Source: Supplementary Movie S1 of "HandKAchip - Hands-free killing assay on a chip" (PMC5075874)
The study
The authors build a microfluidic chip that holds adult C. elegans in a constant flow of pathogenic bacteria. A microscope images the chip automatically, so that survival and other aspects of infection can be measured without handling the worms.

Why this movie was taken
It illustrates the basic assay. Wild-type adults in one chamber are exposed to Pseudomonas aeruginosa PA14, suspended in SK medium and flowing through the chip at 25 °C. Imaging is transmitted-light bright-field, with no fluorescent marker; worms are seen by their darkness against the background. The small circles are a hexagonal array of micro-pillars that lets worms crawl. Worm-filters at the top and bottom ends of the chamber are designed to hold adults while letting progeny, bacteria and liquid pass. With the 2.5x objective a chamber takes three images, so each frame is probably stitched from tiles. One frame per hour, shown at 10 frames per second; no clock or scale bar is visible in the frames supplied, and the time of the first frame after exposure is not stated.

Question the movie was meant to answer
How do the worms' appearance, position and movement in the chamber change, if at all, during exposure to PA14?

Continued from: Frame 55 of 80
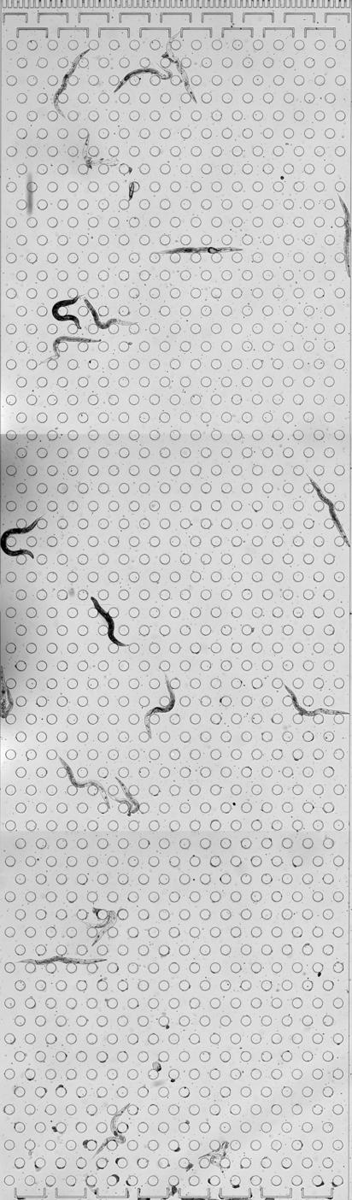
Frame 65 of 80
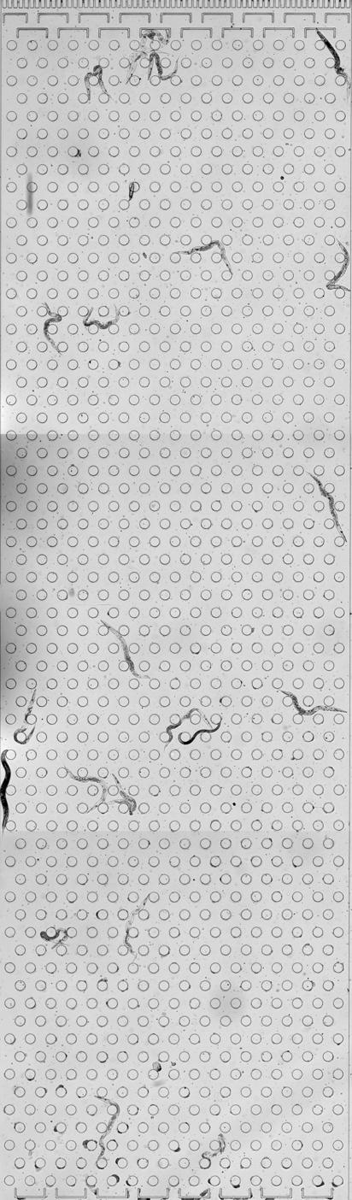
The last adults are dying, with only one clearly living original adult left. Of the three still dark ten hours ago, one dies in the lower-middle chamber: it looks short, thick and dark, then two hours later is longer, straight and paling. That fits the death contraction known from other work, then relaxation as muscle loses tension and gut contents disperse. A second holds nearly the same straight pose in an upper corner for the last few hours and now pales, so it is probably dead. The third remains dark, crosses most of the chamber and later reappears higher up, so its motor system still works; chance or a lower bacterial burden could explain its survival.

A thinner, shorter, sinuous worm also appears and changes place, probably surviving progeny that has grown up here.

Carcasses bend and fold, most noticeably midway, probably under changing flow; one by the side wall breaks up internally into dark fragments within clear cuticle.

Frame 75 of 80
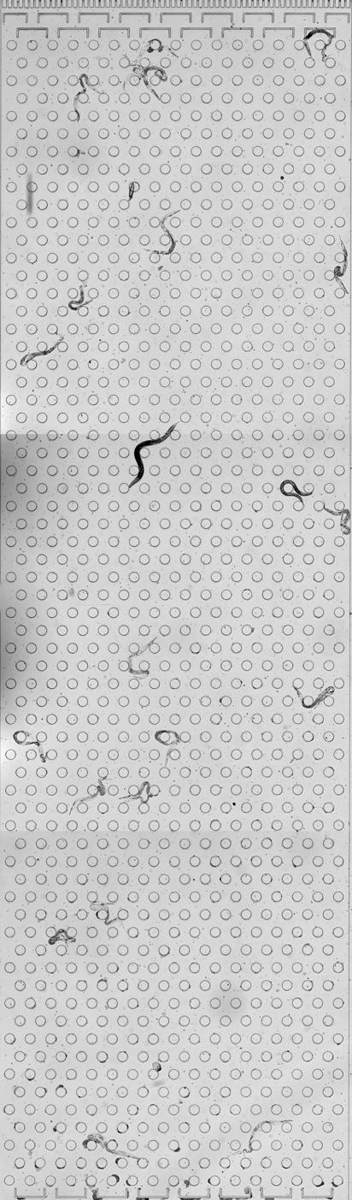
One large adult still drives itself through a chamber of carcasses. This dark, thick worm appears mid-chamber, at the lower filter, again low down, then near the upper filter by the middle of the interval. Over the last two hours it goes from the upper-middle chamber up to the upper filter and back. Crossing nearly the whole chamber in both directions rules out passive drift and shows working motor neurons and body-wall muscle. It has stayed about as long and thick as the original adults since their mass death, when the young worms seen were far smaller, so it is probably the surviving original, though hourly gaps prevent certainty.

At least two thinner, smaller worms also roam: one lies in the upper filter, two are in view together two hours before the end, and one is looped in the upper-middle chamber at the end. The longest are about three-quarters of adult length, so they are probably progeny that have fed and grown on PA14.

The adult in the upper corner pales and folds in place, supporting death. Carcasses barely change around the interval's middle, then many refold and loop around pillars, probably under altered flow. With turgor and muscle tension gone, the emptied cuticle no longer resists. No clear new egg clutch appears.

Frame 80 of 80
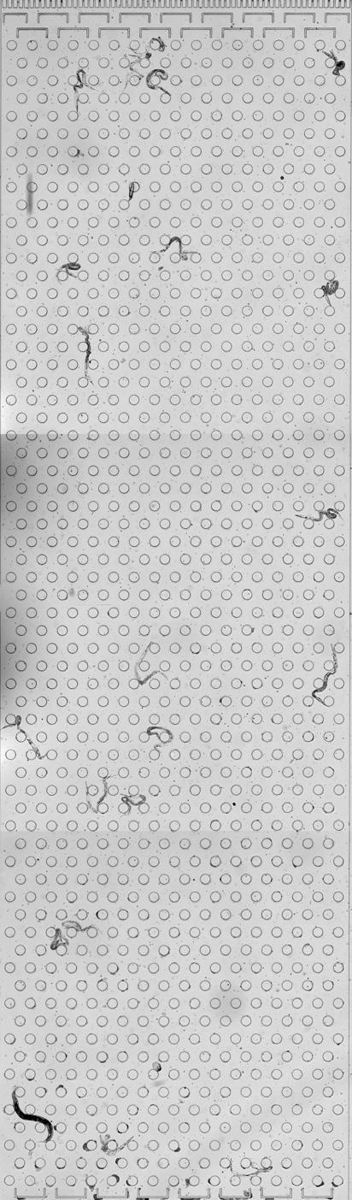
One worm remains strongly mobile to the end, while the dead adults have become passive cuticles. The large, dark worm goes from the upper-middle chamber to the lower end within an hour, then appears higher up, near the filter, bent into a U at a side wall and finally low again. Because carcasses hold almost the same place and shape for the last three hours, drift cannot explain these trips; its motor neurons and body-wall muscle still work. Its dark gut suggests intact tissue, perhaps from a lower PA14 burden, or later birth if it is progeny.

In the first two hours, many carcasses refold, and the upper-corner adult collapses into a crumple, confirming its death. Their near-simultaneous change and later stillness suggest a flow disturbance that then settled. A thinner dark form against the upper side wall, seen once, may be the smaller worm. No new egg clutch appears, so the survivor isn't visibly reproducing.

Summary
Flowing PA14 is both food and pathogen for these adults, whose alternating dorsal and ventral muscle contractions push the body against the pillars. Times count from the first frame, not from first exposure. From 0 to about 24 h, some two dozen dark adults crawled, mixed and formed tangles that came apart. About 250 eggs were in view by 6 h, so reproduction still worked, and L1 larvae appeared from then on. The eggs mostly drifted to the lower filter, with one probable backflow at about 14 h. Between 24 and 34 h the egg field cleared without refilling, and one adult probably died by 32–34 h. From 34 to 44 h deep S-bends gave way to coils, then shallow or straight postures (about three bends per body falling to two), and bodies shortened slightly, suggesting failing motor control. Most adults died between 44 and 54 h: many shortened, movement stopped, bodies paled, and about three stayed dark. By 64 h one clearly living original adult probably remained, beside a few growing progeny. Carcasses became flexible cuticles folded around pillars, while one large dark worm still roamed at 79 h.

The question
The movie answers the descriptive question clearly. Worms begin dark, sinuous and mobile (frames 1–25), become coiled or straighter while still relocating (frames 35–45), then mostly stop and turn translucent (frames 45–55). By frame 80 nearly all are crumpled carcasses. Position changes from active hourly rearrangement, often biased upstream, to carcasses lodged among pillars. Only one large worm still crosses the chamber.

It answers the question of cause only partly. PA14 is the likely killer, but without uninfected controls, ageing, poor feeding or chamber stress remain possible. Hourly frames miss crawling speed and exact death times, and bacterial load is invisible.

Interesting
1. Egg output falls (24–34 h) before posture and movement clearly fail (34–44 h). Self-sperm depletion or infection could stop reproduction first; other bacterial pathogens delay or reduce egg laying (PMC7282525). The order is fairly sure, the cause is not. Compare worms on harmless bacteria or avirulent PA14, add males to replenish sperm, and count eggs in the outflow and uterus.

2. Several dying adults became short and dark, a few little more than half their former length, mostly between 45 and 54 h, while later carcasses lay long and pale. One animal showed the sequence from short to long, straight and pale over about three hours. This fits the transient death contraction that precedes intestinal necrosis in other work (PMC5863043). I am fairly sure of the shortening, less so of the mechanism. Image every minute with a muscle calcium reporter and track gut granule fluorescence.

3. One large worm still moved at 79 h, when the other original adults had apparently died, and smaller progeny grew to about three-quarters of adult length in the same flow, last seen at 75 h. The large worm was already adult-sized when the progeny were only about a third as long, so it is probably an original with fewer bacteria or stronger defence; the progeny were younger and exposed for less time. Survival is sure, the reasons are not. Track individuals continuously, use fluorescent PA14 to measure gut load, and retest the survivor's offspring for heritable resistance.

